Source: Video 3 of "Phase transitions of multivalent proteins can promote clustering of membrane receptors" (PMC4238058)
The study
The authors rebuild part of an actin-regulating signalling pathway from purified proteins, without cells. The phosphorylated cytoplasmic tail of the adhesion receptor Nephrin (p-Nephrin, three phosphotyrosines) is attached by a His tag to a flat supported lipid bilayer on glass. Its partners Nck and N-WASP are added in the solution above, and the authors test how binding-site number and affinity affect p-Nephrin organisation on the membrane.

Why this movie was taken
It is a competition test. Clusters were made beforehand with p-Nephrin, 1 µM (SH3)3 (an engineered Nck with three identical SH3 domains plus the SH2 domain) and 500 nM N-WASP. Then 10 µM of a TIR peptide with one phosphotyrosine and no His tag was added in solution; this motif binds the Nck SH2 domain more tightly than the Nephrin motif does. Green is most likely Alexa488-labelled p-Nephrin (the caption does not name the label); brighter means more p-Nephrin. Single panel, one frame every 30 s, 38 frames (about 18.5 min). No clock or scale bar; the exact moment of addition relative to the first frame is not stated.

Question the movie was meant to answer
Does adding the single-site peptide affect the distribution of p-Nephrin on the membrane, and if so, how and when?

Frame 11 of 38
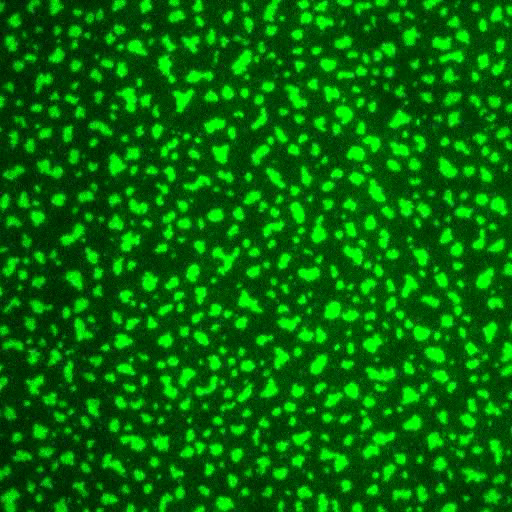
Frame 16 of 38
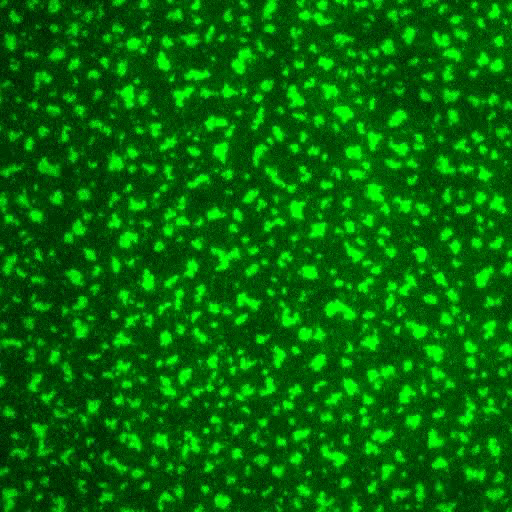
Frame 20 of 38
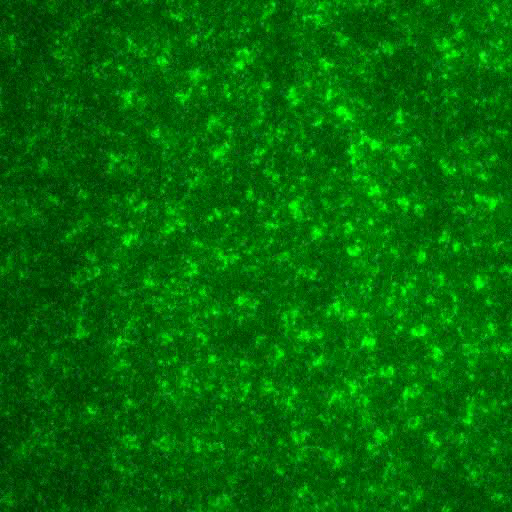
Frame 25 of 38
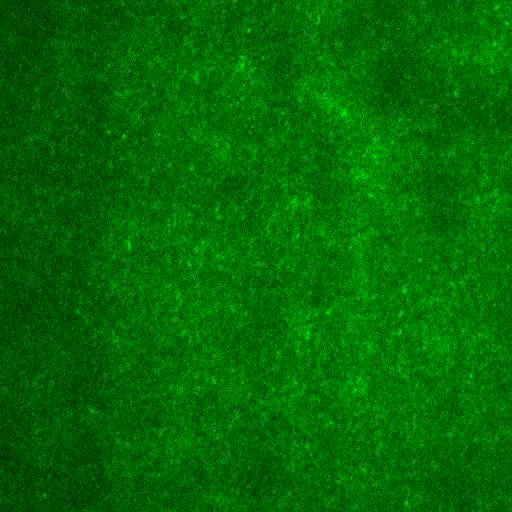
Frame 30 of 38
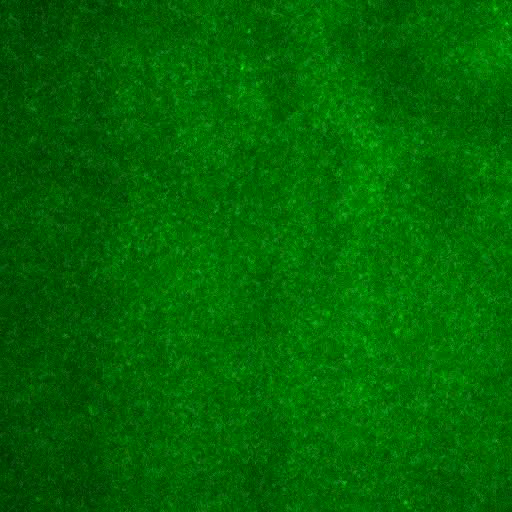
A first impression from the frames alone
Clusters dissolve by internal mottling inside a nearly fixed outline, not by smooth shrinkage from the edge. Seen: large p-Nephrin clusters become ragged and grainy inside while their footprint stays recognisable, then the remnants fade in place. Established: a droplet losing material only through its boundary should shrink and stay smooth, with line tension rounding it. Inference: the small TIR peptide enters from solution over the whole face of a two-dimensional cluster, so links are lost throughout and line tension falls before the patch has emptied. Dissolution may resemble loss of network connectivity more than droplet evaporation.

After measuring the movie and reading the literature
Large receptor clusters fade and turn patchy
In one movie of a competing peptide breaking up membrane receptor clusters, most large clusters lost brightness across their whole area and turned patchy within about two to three minutes, while small clusters lost theirs faster than fading alone predicts.

These clusters are two-dimensional condensates of p-Nephrin held together by (SH3)3 and N-WASP. The first reader proposed that the competing peptide dissolves them from within a nearly fixed outline, not from the rim.

The strongest evidence against the simple version is cluster size. If all clusters faded alike to 0.6, peaks of every size should retain about 0.62-0.66 at f18. They retain 0.34, 0.48, 0.58 and 0.68 from small to large, although untreated peaks stay at 0.93-1.02. About 1-1.5 px of edge loss plus fading gives the trend but no tested combination fits fully. Half-maximum area also falls. Early on (f14-17) fade wins over erosion in only 18-31 of 51 large clusters.

Later, large clusters do fade. Fade beats erosion in 41/51 at f18, 43/51 at f19 and 47/51 at f20; amplitude falls to 0.60, 0.37 and 0.24, and is 1.01-1.06 untreated. Adding real shape change to synthetic clusters, erosion of 1 px or more is taken for fade in only 2-5/52, but erosion of 0.5 px is not resolved. So the test can fail, and did not for large clusters.

The patchiness is more than noise: 98-100% of 50 unsaturated cores exceed a real-noise null by 2.6-3.1 times at f16-20. Untreated cores exceed it too, by 1.3-1.7 times, and their residuals persist as strongly, so part is ordinary shape change. Bright spots per cluster rise from 1.06 to 1.57 by f19, untreated 1.02-1.09; cavities are not resolved. Freshly formed clusters are irregular without peptide.

Signal stays on the membrane: the mean is flat while background rises.

My reading is mixed: whole-face loss in large clusters plus edge or size-dependent loss. That peptide acts across the face is inferred; neither it nor (SH3)3 was imaged, and line tension was not measured. Breakup below the resolution would look the same. Slow p-Nephrin exchange in Nck-made clusters would help uneven loss persist.

The paper reports and plots sharp disappearance, and Figure 6A shows ragged dim clusters without comment. Peptide dissolution of Nck droplets is known, and so is small domains vanishing first on bilayers. What remains new is the measured mode of loss, from one movie. Faster unsaturated imaging with labelled peptide would separate density loss from breakup.

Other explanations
1. Edge-limited shrinkage alone. For: small clusters go first, area and rim signal fall, and early frames are undecided. Against: fails in 41/51, 43/51 and 47/51 large clusters at f18-20; predicts the largest peaks at 0.92 (1.75 px erosion) where 0.68 is seen. Alone: 8%; as a contributor, likely.
2. Breakup into pieces below the resolution. For: maxima 1.57 at f19; the patchy synthetic gives 1.41-1.47 and 41-46/49 fade wins. Against: resolved pieces only 1.12, holes 2%, but resolution limits both. Not separable from density loss; about 25%.
3. Noise, clipping or codec. For: all present. Against: 98-100% of 50 unsaturated cores exceed a real-noise null, and residuals correlate. Sole cause: 3%; contributes at f20-21.
4. Ordinary shape change. For: untreated cores are 1.3-1.7 times null with r up to 0.76; the paper reports fluctuating edges and low line tension without peptide. Against: untreated amplitude, CV and maxima stay flat. Sole cause: 4%; part of the texture.
5. Bleaching or loss from the membrane. Against: mean flat over f14-21. Under 1%.

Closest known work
Nearest opened: PMC10755736 (passages). A monovalent phosphotyrosine peptide for the Nck SH2 domain dissolves Nck/N-WASP/3pY droplets: same competition. Differs: 3D droplets, followed by images and turbidity; the passages read do not describe how the interior changes. What is left as new: the measured mode of loss in a membrane-bound layer (late fade and patchiness in large clusters, faster loss of small ones).
PMC13173654 (passages): dissolution of spinodal polymer-blend patterns followed by structure factor; contrast decays over a whole pattern and the interface term speeds fine structure, which resembles small clusters going first. Theory and simulation, no membrane or competitor.
PMC13629676 (passages): lipid domains on supported bilayers shrink and the smallest vanish first; size order is the same, trigger and material differ.
PMC9908939 (passages): dilute droplets form inside condensates after composition change; cavities, which we do not resolve.
PMC10275875 (passages): vacuoles in enzyme-cut DNA droplets; 3D, cavities.
PMC9361016 (keyword search): nephrin cluster protocol; no dissolution experiment found.
PMC13159163 (search opening only, a check, not opened): voids nucleating in condensates.
PMC4238058: source.

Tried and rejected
Uniform fade at all sizes: rejected. Retention by distance to the edge: included clipped clusters, kept only as evidence against. First texture test: clipping put baseline texture below its null, so replaced by unsaturated clusters. Residual persistence as proof of dissolution texture: rejected, untreated shape change correlates as strongly. Cavity search: none resolved. Tile half-times 17.9-19.3: not interpreted, clipping delays bright tiles. Synthetic amplitudes in a check returned NaN; a check reran the test with usable amplitudes and real shape change. Clusters of 8-25 px not used: untreated peaks fell to 0.77.

